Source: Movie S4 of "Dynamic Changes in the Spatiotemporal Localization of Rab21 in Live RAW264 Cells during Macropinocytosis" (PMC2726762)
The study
The authors express fluorescently tagged Rab21, a small GTPase of the Rab family, in live mouse RAW264 macrophages and compare where and when it appears with other Rab proteins, membrane lipids and a lysosomal marker during macropinocytosis, the uptake of fluid into large vacuoles that close from ruffles of the cell surface.

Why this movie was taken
It is one of two movies pairing Rab21 with a phosphoinositide probe. Cells co-express GFP-Rab21 (wild-type, green) and CFP-Akt-PH (shown in red), a probe that preferentially binds the lipid PI(3,4,5)P3. Cells were serum-starved for 2 h and stimulated with M-CSF to enhance macropinocytosis. Left panel: phase contrast. Right panel: merged fluorescence of the same field, labelled Rab21 and Akt-PH. Widefield epifluorescence; images every 10 s. No clock or scale bar is visible in the first and last frames; the file may contain repeated frames, so the total real duration is not known.

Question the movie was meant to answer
Where and when do Rab21 and the PI(3,4,5)P3 probe appear during macropinocytosis, and how do their timings compare?

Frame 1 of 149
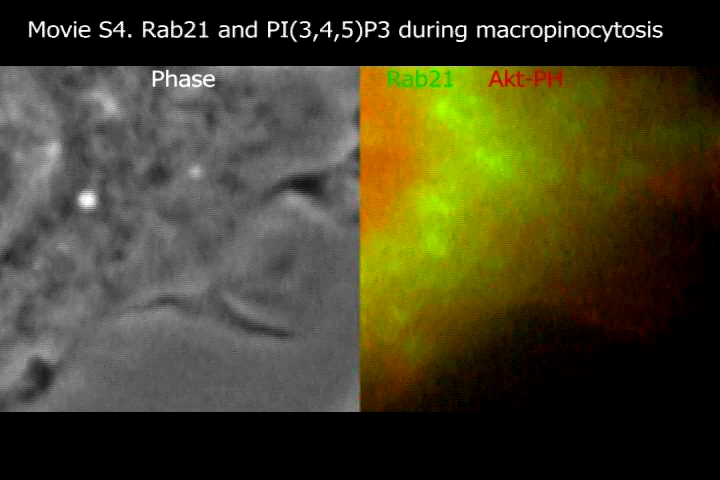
This is the edge of a living RAW264 macrophage, a cell that drinks its surroundings. M-CSF activates its receptor and, through it, PI3-kinase, which makes PI(3,4,5)P3 in the plasma membrane. In macrophages generally, this lipid works with Rac-driven actin to raise ruffles that curve into cups, close, and pinch off as fluid-filled macropinosomes. The new vacuole then matures by exchanging its lipids and Rab GTPases. Akt-PH reports where PI(3,4,5)P3 is made (it can also bind PI(3,4)P2), while GFP-Rab21 shows which membranes carry this GTPase. Seeing both on one vacuole should show whether Rab21 arrives while the lipid is still present or only after it has gone.

The cell is already ruffling: curved, phase-dark folds stand along its thin margin, and one short arc could be the wall of a forming cup, though nothing here shows a closed vacuole. Rab21 is concentrated in patches over the granular, thicker cytoplasm, probably on existing endosomal membranes. Akt-PH is diffuse, relatively stronger toward the cell body and faintly present in the thin margin near the folds. Because widefield signal rises with cell thickness, that broad gradient does not by itself show local lipid production. Neither probe yet outlines a ring or cup.

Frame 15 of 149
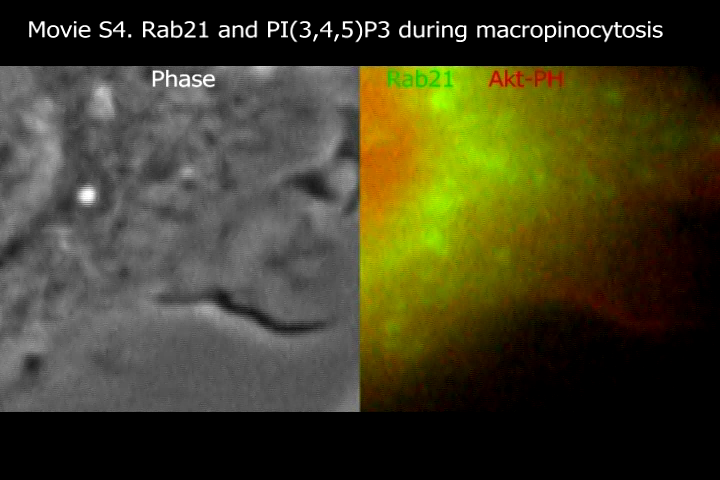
The macrophage is building a larger ruffle at its free margin. The two short folds, including the arc I took as a possible cup wall, have extended and joined into one continuous, sharply phase-dark ridge. Growing actin filaments are probably pushing the membrane up there, although actin is not labelled. The ridge has not curled into a circle, so this is still a ruffle and not a closed macropinosome.

Akt-PH now traces a thin line along part of this ridge, suggesting that PI3-kinase is supplying PI(3,4,5)P3 where the membrane is folding. Stacked membrane in a ruffle would also brighten the probe in widefield, so some of the line may be geometry. Rab21 forms no matching line and stays in its patches over the thicker cytoplasm. So far the lipid probe marks the ruffle without visible Rab21 enrichment, consistent with Rab21 joining at a later step, but only a closed vacuole can test that.

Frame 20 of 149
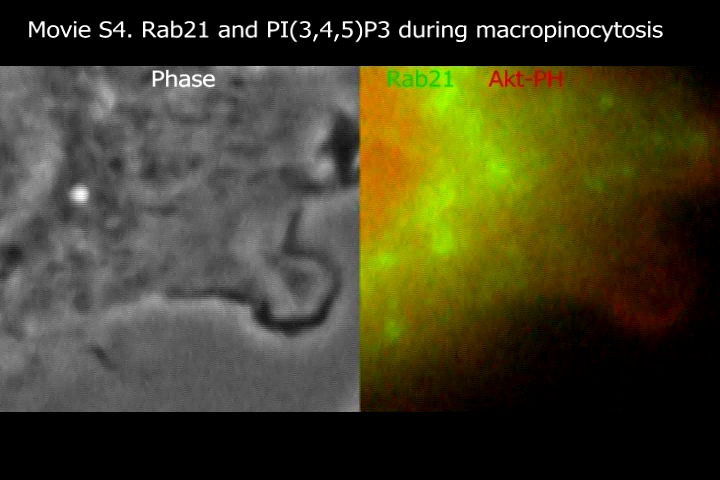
The macrophage is bending its straight ruffle into a cup. The ridge now wraps around the outer side of a rounded pocket at the margin and turns back toward the cell, while the thin sheet beside it has withdrawn, leaving a notch. Some of that membrane was probably drawn into the curling ruffle, though simple retraction would look similar. The whole change happened within one 10-s imaging step, which fits actin-driven folding. The wall is dark on the outside but pale and indistinct on the side facing the cell, so I cannot tell whether the cup has closed.

Akt-PH follows the curved rim and faintly fills the pocket area, suggesting that PI(3,4,5)P3 persists as the ruffle becomes a cup. Tracking the new curve strengthens the link to this membrane, although overlapping folds still contribute. Rab21 shows no enrichment around the cup and stays in its cytoplasmic patches, so the lipid probe still leads.

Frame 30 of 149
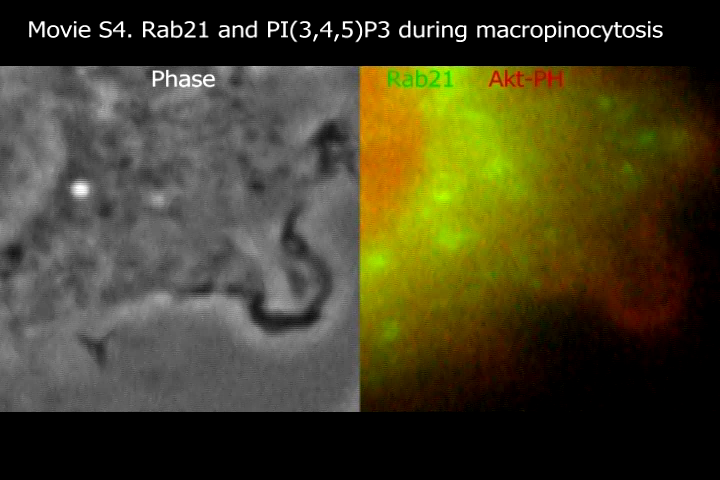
The macrophage is tightening its cup instead of extending it. Over what are probably two 10-s imaging steps, the ridge's arm nearest the cell first folds into a small kink, then joins the outer wall in a smooth curve. The outer wall draws slightly inward and the dark centre of the pocket narrows. Actin remodelling, perhaps with myosin contraction, could pull the rim inward this way, although neither is labelled. The side facing the cell remains a pale band without a distinct wall, so closure is still unproven. A separate fold farther along the margin shrinks and breaks up, showing that not every ruffle grows steadily.

Akt-PH still marks the curved wall and the area within it, so PI(3,4,5)P3 probably persists while the cup reshapes. Rab21 remains in the cytoplasm, where some patches now look like compact spots, probably moving endosomes. It still does not outline the cup, so the lipid signal continues to precede any Rab21 recruitment here.

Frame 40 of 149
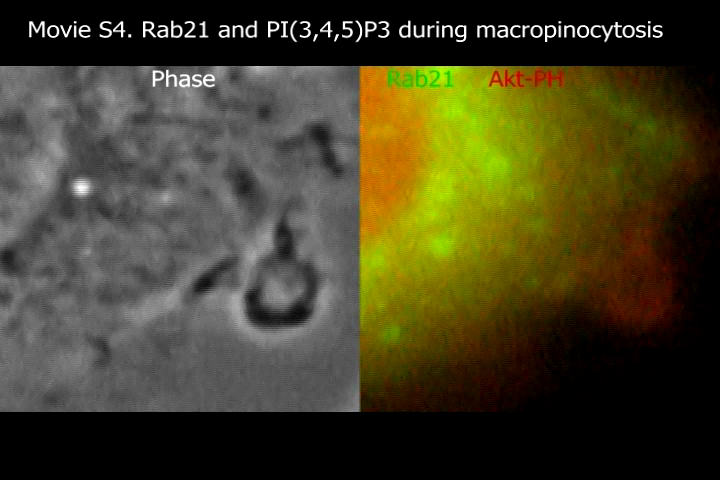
The macrophage has rounded its cup into a nearly complete ring. In the first of probably two 10-s steps, the wall thickened and folded inward. In the second, its two ends met on the cell-facing side, where a thin dark wall replaces the pale gap I noted earlier, leaving only a short stalk of ruffle pointing back along the old ridge. The neighbouring margin ridge has separated and tilted away. Contraction of the actin-rich rim probably drew the ends together. A ring seen from above can still be open at the top, so this is a circular cup or a just-closing macropinosome; sealing and scission from the surface remain unproven.

Akt-PH covers the ring and the stalk region as a fuller patch, suggesting that PI(3,4,5)P3 persists through rounding, although overlapping membrane also adds signal. Rab21 still forms no ring here, so its recruitment, if it comes, follows this stage.

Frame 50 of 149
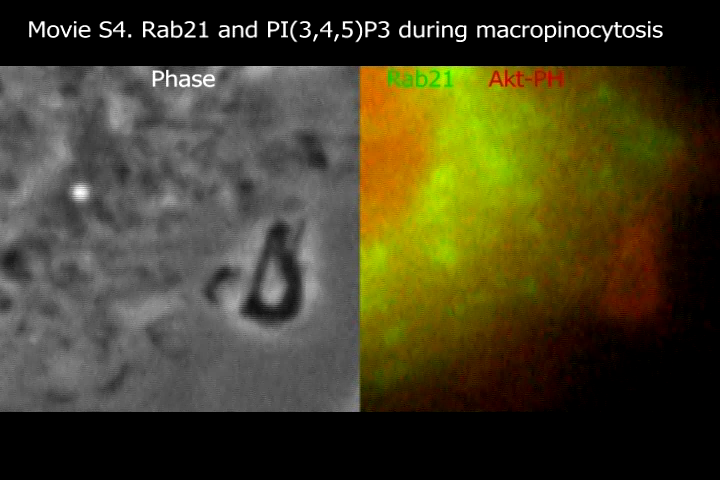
The macrophage is squeezing its round cup into a narrow teardrop. Over what are probably two 10-s steps, the side walls draw together and the bright lumen shrinks, while the thin wall I saw on the cell-facing side becomes as dark and continuous as the rest and the stalk merges into the apex. Contraction of cortical actin, perhaps with myosin, could narrow the cup like this and bring its lips together, but tilting of a standing ruffle would look similar. A sealed vacuole under little tension usually rounds up, so the angular outline suggests that actin still holds this membrane; sealing remains unproven. Nearby, one ridge bends into a small hook and two other folds fade, so ruffling continues to turn over.

Akt-PH narrows with the cup into a matching wedge, suggesting that PI(3,4,5)P3 stays on this membrane through constriction. Rab21 still draws no outline there. Its faint signal in the neighbouring margin lies away from the cup, so the lipid probe keeps its lead.

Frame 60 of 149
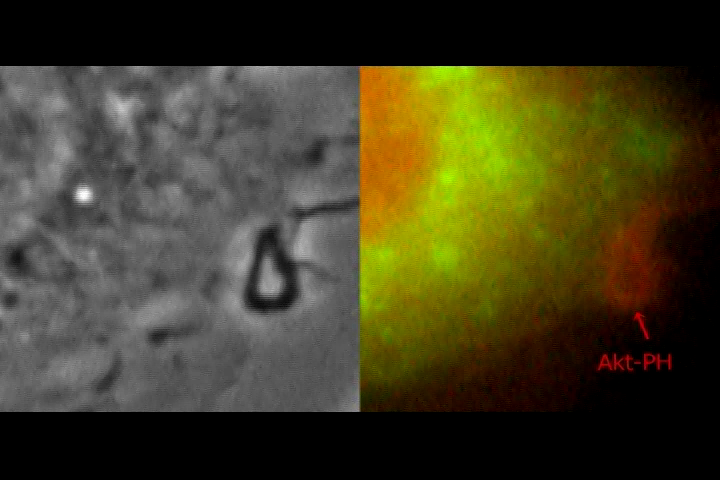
The macrophage holds its cup in the constricted teardrop form and makes it slightly smaller, while starting new folds beside it. Over what are probably two 10-s steps, the base loses its sharp corner and the lumen shrinks a little, much less than in the previous squeeze. Smoothing of the base might mean the actin scaffold is loosening, but the apex is still pointed, so sealing remains unproven. A thin dark ridge appears abruptly in the first step, running outward from near the apex along the cell's margin, and then lengthens. It is probably a newly lifted or folded edge. A finer strand leaves the cup's outer wall, and the small hook fades.

Akt-PH now outlines the cup more clearly, with a slightly dimmer centre, as expected if PI(3,4,5)P3 lies in the enclosing membrane; the authors' arrow marks this signal. It also reaches from the apex toward the new ridge, perhaps marking fresh lipid production or overlapping folds. Rab21 still does not outline the cup.

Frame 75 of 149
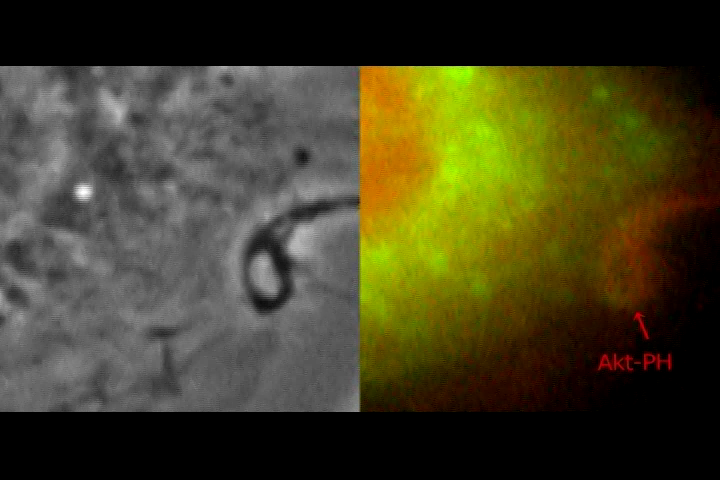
The macrophage floods its narrowed cup with PI(3,4,5)P3 and then begins to lose it. Akt-PH jumps in the first of three 10-s steps, over the whole cup and the neck toward the ridge, to its strongest level so far, then falls over the next two steps and resolves into a ring with a dim centre. Rab21 in the same area does not rise with it in that first step, so extra overlapping membrane alone is an unlikely cause and new lipid production is likelier. In other macrophages PI(3,4,5)P3 rises transiently in cups just after the ruffle closes into a circle (PMC4310286), and an Akt-PH probe peaks around macropinosomes after sealing (PMC8355319). The surge therefore suggests a cup that is closing or has just sealed, though nothing here reports sealing directly.

The cup relaxes at the same time. Its base rounds, its lumen becomes oval and widens by about a third, and in the last step the ridge along the margin thickens and sweeps into the apex as one arc. Rounding suggests that the actin scaffold is loosening, but the attached ridge means a connection to the surface could remain. Akt-PH strengthens steadily along this ridge while it declines on the cup, so the two membranes are already diverging. Rab21 becomes slightly stronger around the cup, mainly at its base, in the last two steps, still too close to the cytoplasmic haze to count as recruitment.

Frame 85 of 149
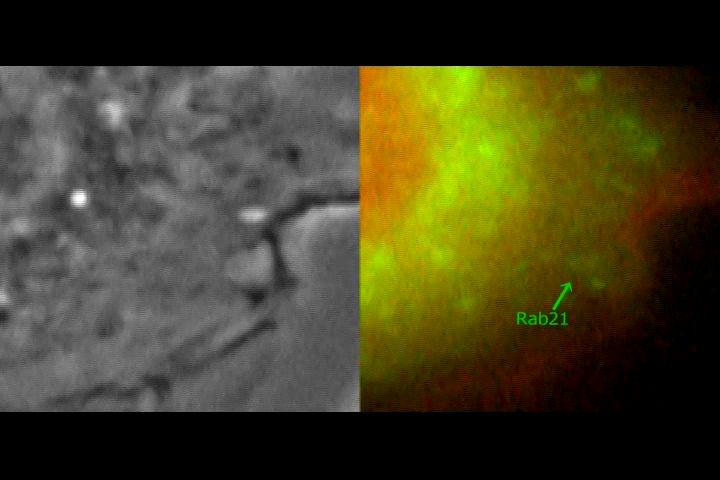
The macrophage is dismantling the thick wall of its cup and probably leaving a macropinosome inside the margin. Over what are probably two 10-s steps, the wall facing the cell first breaks up, leaving a dark remnant at the base and a bar on the outer side. A broader, pale rounded compartment then appears behind that bar. Loss of the actin scaffold after sealing would let a vacuole relax this way, but an unfolding cup or a focus shift could look similar, and no complete limiting membrane is visible. A small bright body beside the apex may be a separate pocket, and a new fold rises along the margin nearby.

Akt-PH remains faintly around the breaking cup, then fades there while persisting along the adjoining ridge, suggesting local loss of PI(3,4,5)P3. Rab21 now appears as faint spots and a partial outline at the compartment, where the authors' arrow points. This is the first plausible recruitment, arriving as the lipid signal declines; the mixed signal at the base earlier may have been its start.

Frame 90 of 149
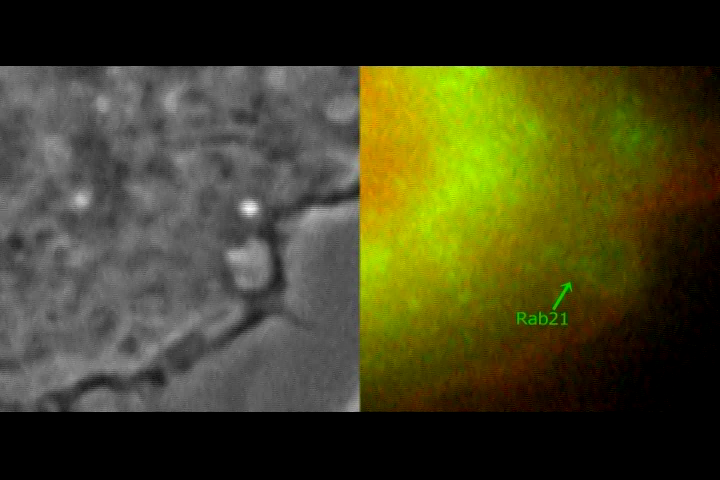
The macrophage now holds a compact compartment just inside its margin, which strengthens the case that the cup became a macropinosome instead of unfolding. In a single 10-s step, the broad pale pocket becomes brighter and sharper-edged, with a boundary visible on the cell-facing side. The outline is still lobed, so residual actin or a fused neighbour may be shaping it, and a remaining connection to the surface cannot be excluded. The small body near the apex becomes round, as a separate vesicle would. Beyond the compartment, the marginal folds join into one continuous dark edge. A focus change probably contributes, because granules across the cell change sharpness too.

Rab21 now forms a faint, rounded haze with a hint of a rim around this compartment, more consistent with membrane association than the earlier scattered spots. Its greater brightness does not show further recruitment, because Rab21 rises by about 15% across the whole cell in this step and the compartment gains no more than its surroundings. Akt-PH no longer clearly outlines the compartment, having lost most of its signal there before this step, while it holds its level along the adjoining ridge. The loss is therefore local to the membrane of the new compartment.

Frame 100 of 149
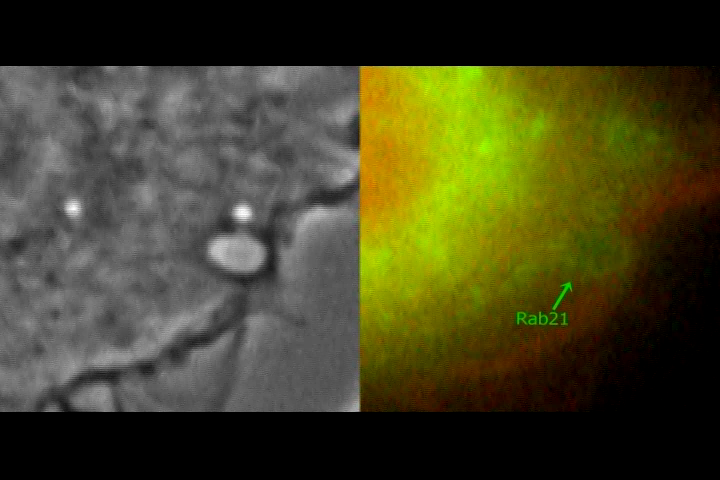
The macrophage has rounded its irregular compartment into a smooth, sharply bounded oval, the clearest sign so far of a sealed macropinosome. In the first of probably two 10-s steps, the pocket becomes a rounded body with one lobe on its cell-facing side. In the second, the lobe merges into an oval pointing into the cell. Loss of residual actin would let membrane relax like this, though a small neighbour fusing could also absorb the lobe. The dark link from the compartment's base to the margin fades in the same step, which would fit detachment from the ruffle, but phase contrast cannot prove scission. The small vesicle beside it stays separate.

Rab21 forms a faint halo around the compartment with a darker centre, as expected if it sits on the limiting membrane, yet it stays barely above the haze. Akt-PH is not enriched there but persists along the adjoining margin, so the PI(3,4,5)P3 loss looks local, not a general dimming from defocus.

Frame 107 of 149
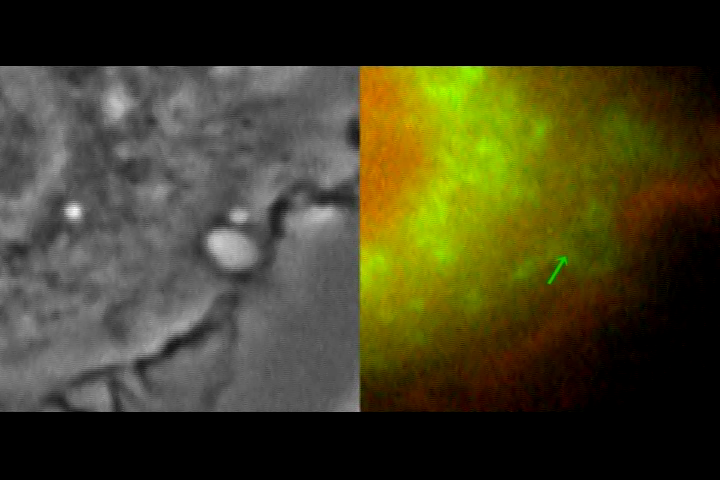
The macrophage has settled its new vacuole into a more compact, tilted oval and opened a little cytoplasm between it and the margin, further support for a sealed macropinosome. The change comes in one 10-s step. The faint internal contour inside the oval disappears, leaving an even lumen, as if the absorbed lobe had finished merging, and the dark band on the outer side thins as the remaining actin-rich ruffle probably disassembles. The vacuole's projected area falls by about 15%, which could be early fluid loss or just reorientation. The small neighbouring vesicle stays separate but dims, perhaps from a focus change. Beside them, the margin lifts a newly hooked fold.

Rab21 now gives a patchy border that stands clearly above the cytoplasmic haze around a dark centre, the first convincing ring on this vacuole. One Rab21 patch lies at the small vesicle, which may carry Rab21 too, and a brighter spot lies well away toward the cell body, probably a mobile endosome. Akt-PH stays off the vacuole yet marks the new fold, so PI(3,4,5)P3 production continues at the surface while the internalized membrane appears to carry Rab21 instead.

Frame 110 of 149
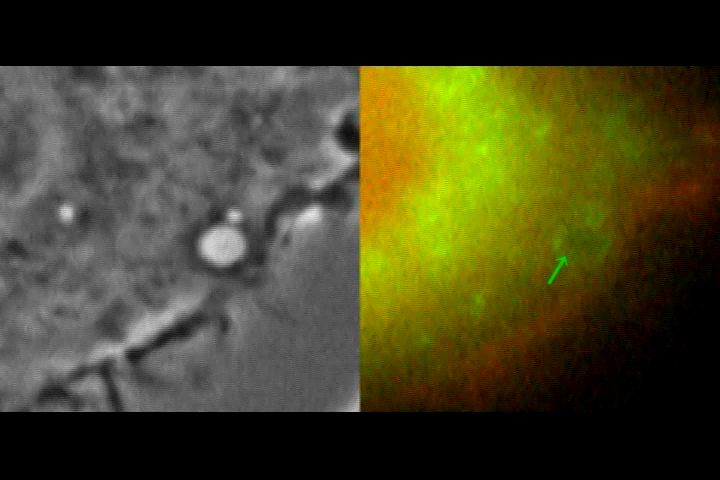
The macrophage has let its macropinosome round into a nearly perfect circle, the shape expected of a sealed, fluid-filled vacuole once the actin around it no longer distorts it. In one 10-s step, the tilted oval becomes round and its projected area recovers by roughly 7–10%, so the drop a step earlier was probably reorientation and not fluid loss. The vacuole also shifts slightly inward from the margin. The small neighbouring vesicle now almost touches it, which could mean docking, but their outlines remain separate and no fusion is visible.

Rab21 draws a clear ring with a dark centre that matches the vacuole, so it most likely sits on the limiting membrane. Two Rab21 accumulations interrupt the ring: the brightest touches the vacuole's cell-facing edge and may be an endosome docking there or a patch of the membrane, and a weaker one lies at the small vesicle. Akt-PH remains along the ruffling margin but off the vacuole, supporting Rab21 enrichment after most PI(3,4,5)P3 has left this membrane.

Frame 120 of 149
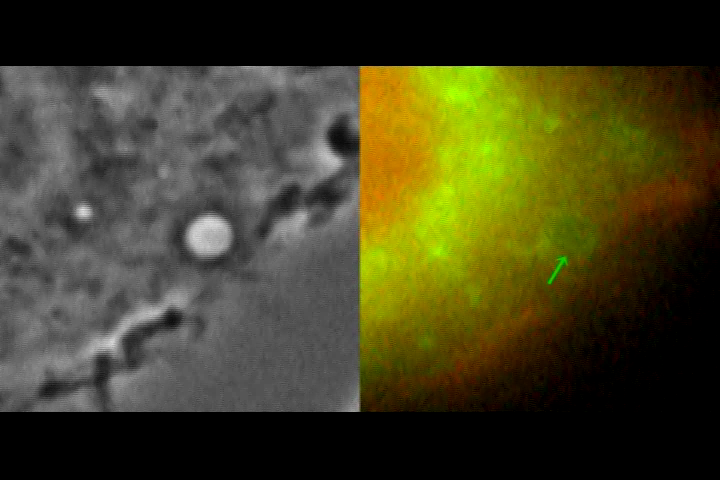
The macropinosome has probably fused with the small vesicle touching it. In one 10-s step the vesicle vanishes, leaving a faint pointed tip on the vacuole where it sat. In the next step the tip is gone and the vacuole is an even circle. That order fits fusion followed by smoothing of the joined membrane, though the vesicle could have slipped out of focus. The vacuole's projected area rises by some 6–10%, in the right direction but more than a vesicle about a third as wide should add, so rounding or focus probably contributes and the size change is weak evidence. Meanwhile the vacuole drifts farther inward, away from the margin, perhaps by transport along microtubules.

Rab21 still encircles the vacuole as a faint ring. Its patch where the vesicle sat lingers through the first step and fades by the second, and the spot on the cell-facing edge fades too, so either may have delivered some Rab21 membrane. Akt-PH stays off the vacuole but persists along the margin, where ruffles kink and break up. Rab21 therefore outlasts the detectable PI(3,4,5)P3 signal here.

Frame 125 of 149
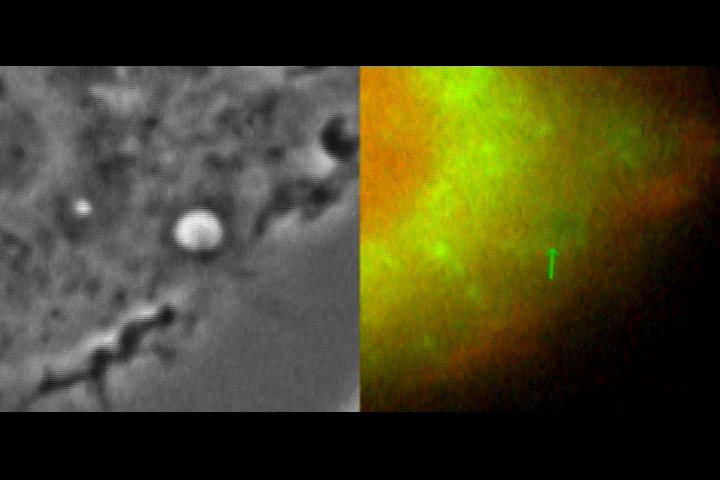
The macrophage keeps drawing its macropinosome inward, and the vacuole has lost its even roundness. In one 10-s step, it moves farther from the margin by nearly a third of its diameter and flattens slightly, with a greyer notch on its margin-facing side. A sealed vacuole dents like this if it loses some fluid and its membrane slackens, or if the cytoskeleton or a neighbouring organelle presses on it. Its projected area has not fallen, so indentation, a small vesicle lying over that edge or a focus shift explains the notch better than shrinkage. The margin ridges thin and fragment as ruffles continue to turn over.

Rab21's ring is now much less distinct, leaving a faint patch at the vacuole. That patch is still slightly brighter than the surrounding haze, so blurring of the ring is at least as likely as Rab21 leaving the membrane, and one image cannot separate them. Akt-PH persists along the margin and has not returned to the vacuole, so the PI(3,4,5)P3 phase there appears finished.

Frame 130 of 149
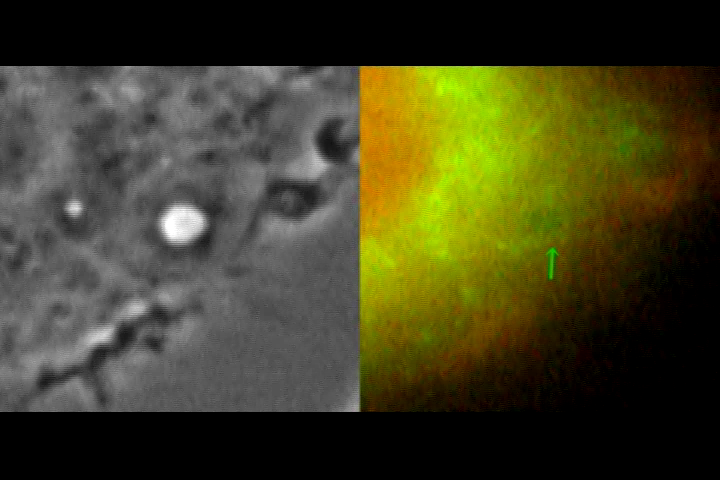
The macrophage carries its macropinosome farther inward without measurably shrinking it. In one 10-s step, the vacuole moves about two-fifths of its diameter away from the margin. Its greyer notch disappears, leaving a bright, even lumen of nearly the same size, though its outline is still slightly angular. The notch was therefore more likely a temporary indentation, an overlying vesicle or a focus effect than the start of fluid loss. Because the cell's edge moves inward much less than the vacuole in this step, the vacuole seems to be carried through the cytoplasm, probably along microtubules, although local cytoplasmic flow could also move it.

At the margin, one ridge breaks up further while another fold widens into a dark loop with a paler centre, possibly a new cup, though one view cannot show closure.

A faint Rab21 border around a dim centre moves with the vacuole, so at least some Rab21 remains on its membrane. Akt-PH stays diffuse along the margin and off the vacuole, without clearly outlining the new loop.

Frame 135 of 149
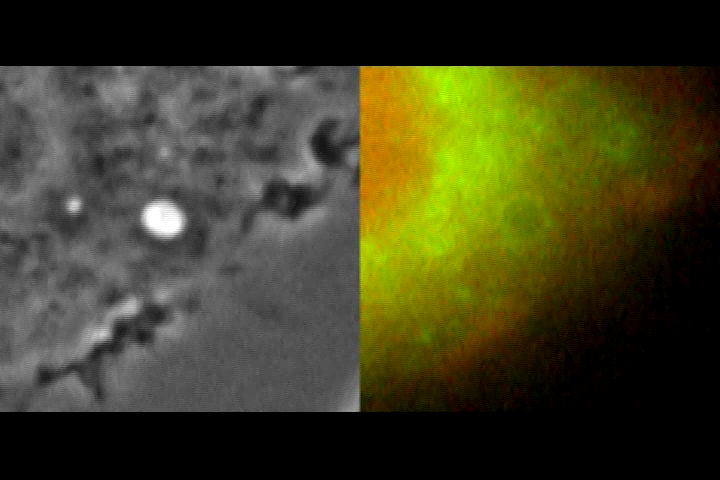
The macrophage moves its macropinosome another half-diameter or so inward in one 10-s step, while the small bright vesicle deeper in the cytoplasm hardly moves. The cell's fluorescent edge is also creeping inward, but by less than half that distance. Both comparisons favour transport of the vacuole itself, probably along microtubules, over bulk flow of the cytoplasm. The vacuole's angular outline becomes a smooth, slightly oval one, and its projected area falls by about an eighth, the first clear drop since it rounded. That could be early fluid loss, although reshaping or focus might produce part of it.

Rab21 shows a more complete thin ring around a dark centre, and the ring has moved inward with the vacuole. Akt-PH remains off this membrane, so Rab21 persists well after detectable PI(3,4,5)P3 has gone.

At the margin, the dark loop contracts into an irregular clump and its pale centre narrows. It is probably a collapsing fold, although a constricting cup remains possible, and Akt-PH gives only a diffuse signal there.

